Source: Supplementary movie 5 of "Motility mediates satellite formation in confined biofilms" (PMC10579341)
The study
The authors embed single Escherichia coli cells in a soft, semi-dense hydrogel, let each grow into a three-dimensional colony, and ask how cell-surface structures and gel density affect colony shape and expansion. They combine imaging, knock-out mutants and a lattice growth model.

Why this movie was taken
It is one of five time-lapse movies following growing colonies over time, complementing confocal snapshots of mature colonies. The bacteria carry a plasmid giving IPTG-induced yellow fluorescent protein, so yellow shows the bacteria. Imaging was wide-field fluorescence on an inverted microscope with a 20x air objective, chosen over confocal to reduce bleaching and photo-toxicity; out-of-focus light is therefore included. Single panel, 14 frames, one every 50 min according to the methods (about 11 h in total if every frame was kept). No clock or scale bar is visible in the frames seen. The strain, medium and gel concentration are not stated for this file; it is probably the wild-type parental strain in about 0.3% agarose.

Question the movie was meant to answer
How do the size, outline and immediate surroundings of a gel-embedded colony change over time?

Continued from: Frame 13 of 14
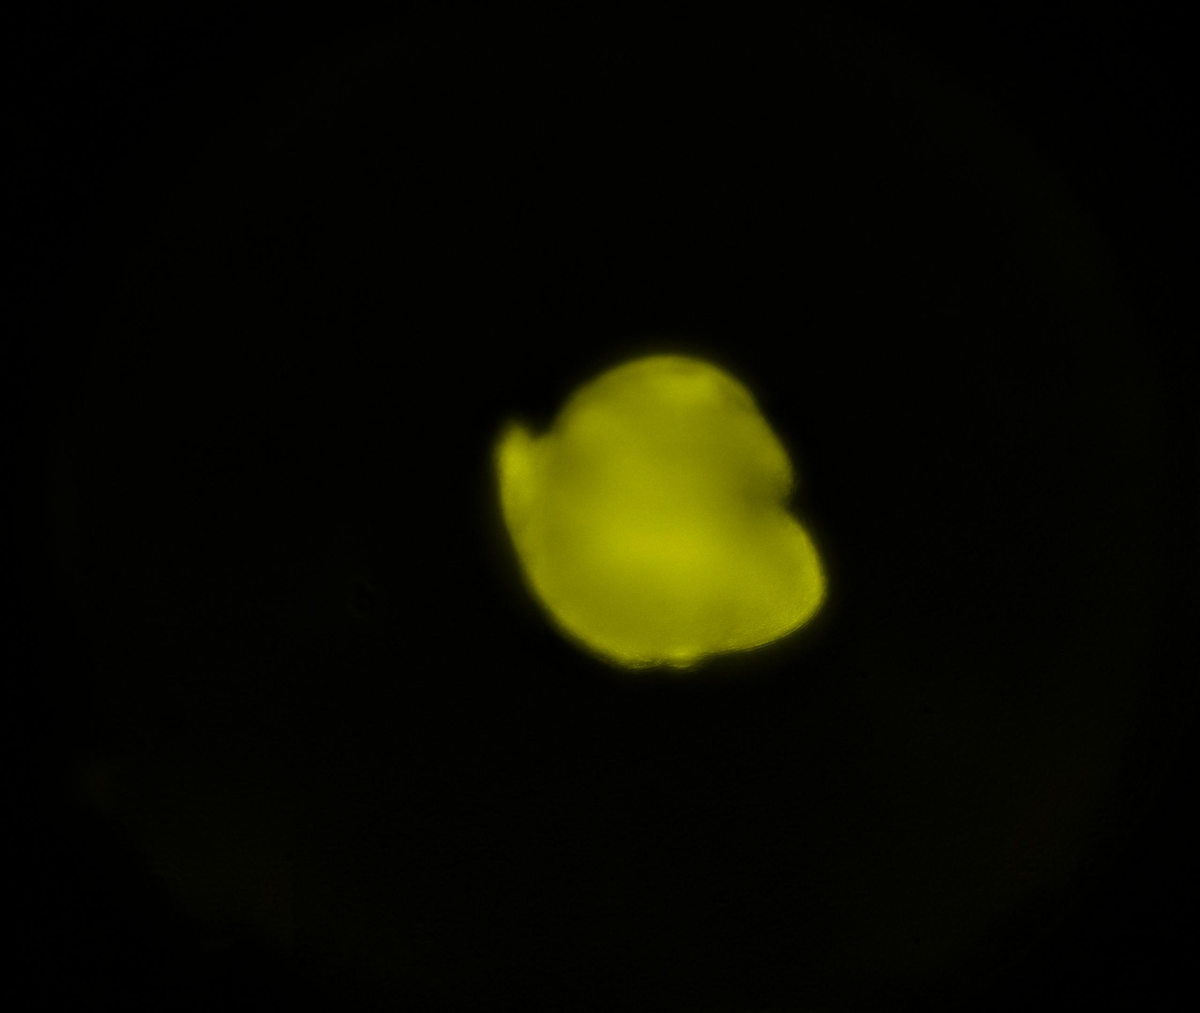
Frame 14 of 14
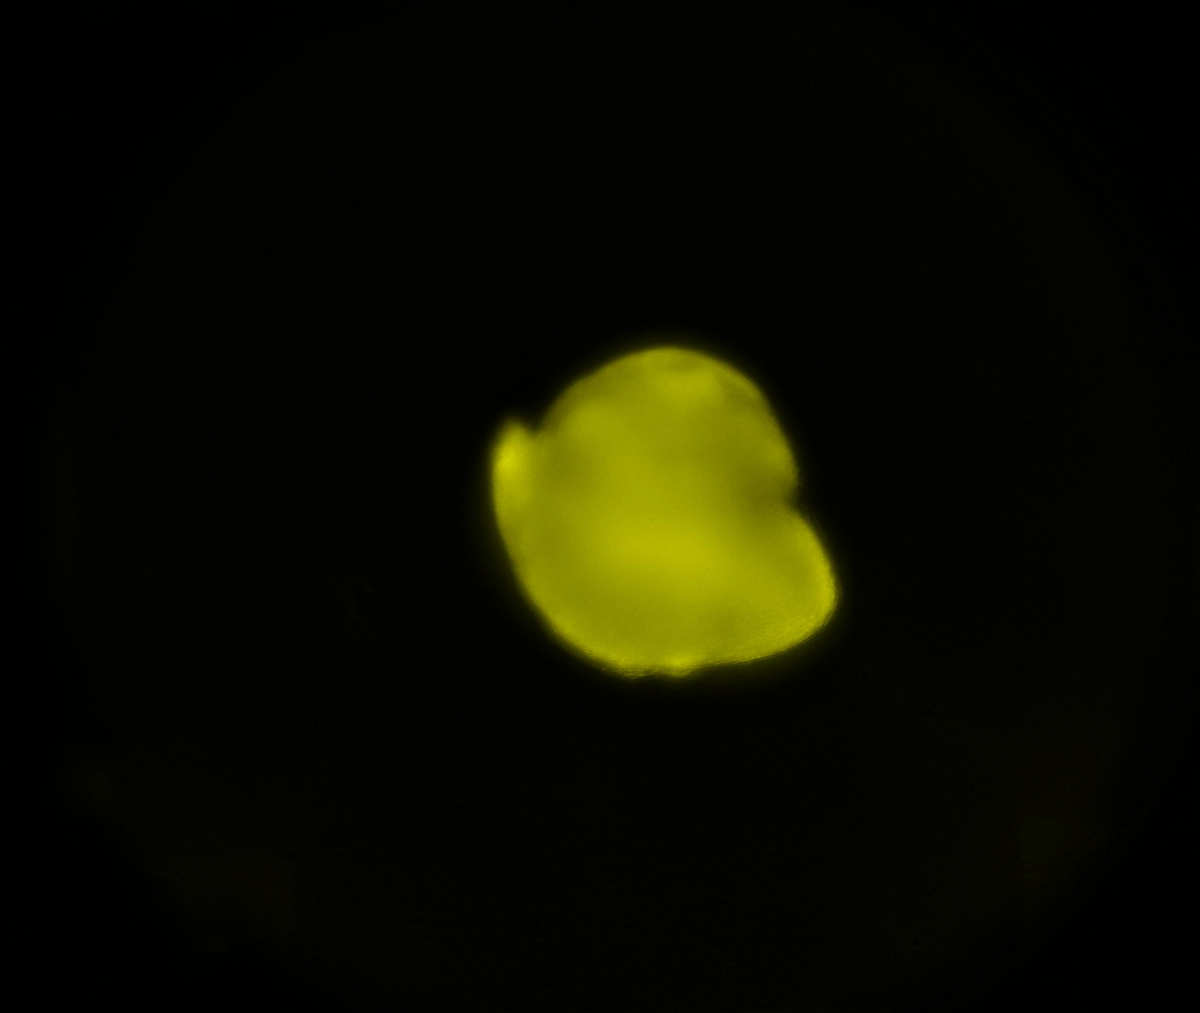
The clone is still expanding at the end of filming, with no sign of a growth arrest. Its diameter rises about 1.06-fold in one interval, or roughly 1.2-fold in volume if depth keeps pace. That implies a doubling time of about three hours, against roughly 50 min early on. The width added matches recent intervals, so a fed outer layer probably still drives the front, though gel resistance remains possible.

The larger lobe advances farthest. Cells also push the notch floor outward slightly more than the neighbouring smaller lobe, so the recess keeps filling; the dim zone behind it is probably thinner in depth. The spur swells and is now among the brightest parts of the clone while its tip barely lengthens, consistent with division and packing in place. The YFP-bright edge also strengthens and lines more of the rim, notably the larger lobe, as better oxygen supply, denser packing or sharper focus could all produce. The knob still stands on the grainy margin.

Arcs of cells still line that margin and none are resolved beyond it, so expansion here is mainly collective, leaving a cohesive, lobed colony.

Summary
*E. coli* dividing in soft agarose must displace gel or enter its pores, while nutrients and oxygen arrive by diffusion. This clone, already compact at 0 min, expands mainly as one cohesive body. Its diameter grows between four- and 5.5-fold by 650 min, depending on where the blurred edge is drawn, or roughly 65- to 160-fold in volume if depth keeps pace. Each interval adds a similar width from the start, so diameter follows a straight line far better than an exponential, and the apparent volume doubling time lengthens from about 50 min to about three hours. Growth limited to a fed outer layer is probable, and diffusion-limited, sub-exponential growth is known for *E. coli* colonies in soft agar [PMC5549765]. Gel resistance is a possible contributor.

The outline breaks symmetry by 150 min, when a lobe and notch appear, and becomes lumpy by 300 min. Faint wisps on the opposite flank, clear by 150–200 min, thicken into a patch by 250–300 min and a joined spur by 400 min. Recesses then fill, and by 650 min the colony is smoother and more convex but still lobed and growing.

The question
The movie answers this partly. Size and outline are clear: the clone enlarges throughout, changing from compact and oval (frame 1) to lobed and notched (frames 4–5), lumpy with a side patch (frame 7) and spur (frame 9), then partly smoothed (frames 11–14). For the surroundings, a sparse fringe (frame 1) largely gives way to the advancing mass; local outliers precede the spur and second lobe, and no separate cells are resolved beyond the final edge. Dim or single cells could be missed because of blur and display clipping, which is strongest in frames 6–8. The agarose is unlabelled, so its deformation is inferred. Depth is unmeasured, and one colony of uncertain strain cannot show which surface structures or gel density matter.

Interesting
First, the lobe and notch persist from 150 to 650 min, and even a small knob keeps its relief while carried outward, suggesting that early weak spots or cracks in agarose set lasting shape. Other movies of this study also show small side buds or uneven bulges, so such symmetry breaking is not peculiar to this clone. I am fairly sure of the persistence, less of its cause. Fluorescent beads in the gel would map strain and cracks.

Second, faint wisps precede the spur, whose tip then advances less than the main front while its body thickens and brightens. A few cells may have entered a gap early and multiplied there. Moderate confidence for local growth, low for how they arrived; a second founder is possible. Confocal imaging of mixed-colour founders would test origin, and non-motile mutants the role of swimming.

Third, front advance is nearly constant and YFP rises along much of the rim late on, suggesting an oxygen- or nutrient-fed growing shell. A rim brighter than the interior also appears in two companion movies. I am sure of the steady advance but not of its cause, since linear spreading on surfaces has been attributed to mechanical constraints [PMC12106844], and unsure of the YFP explanation, since focus and packing also affect brightness. A growth-rate reporter, oxygen sensor and varied nutrient supply would separate diffusion limits from gel resistance.

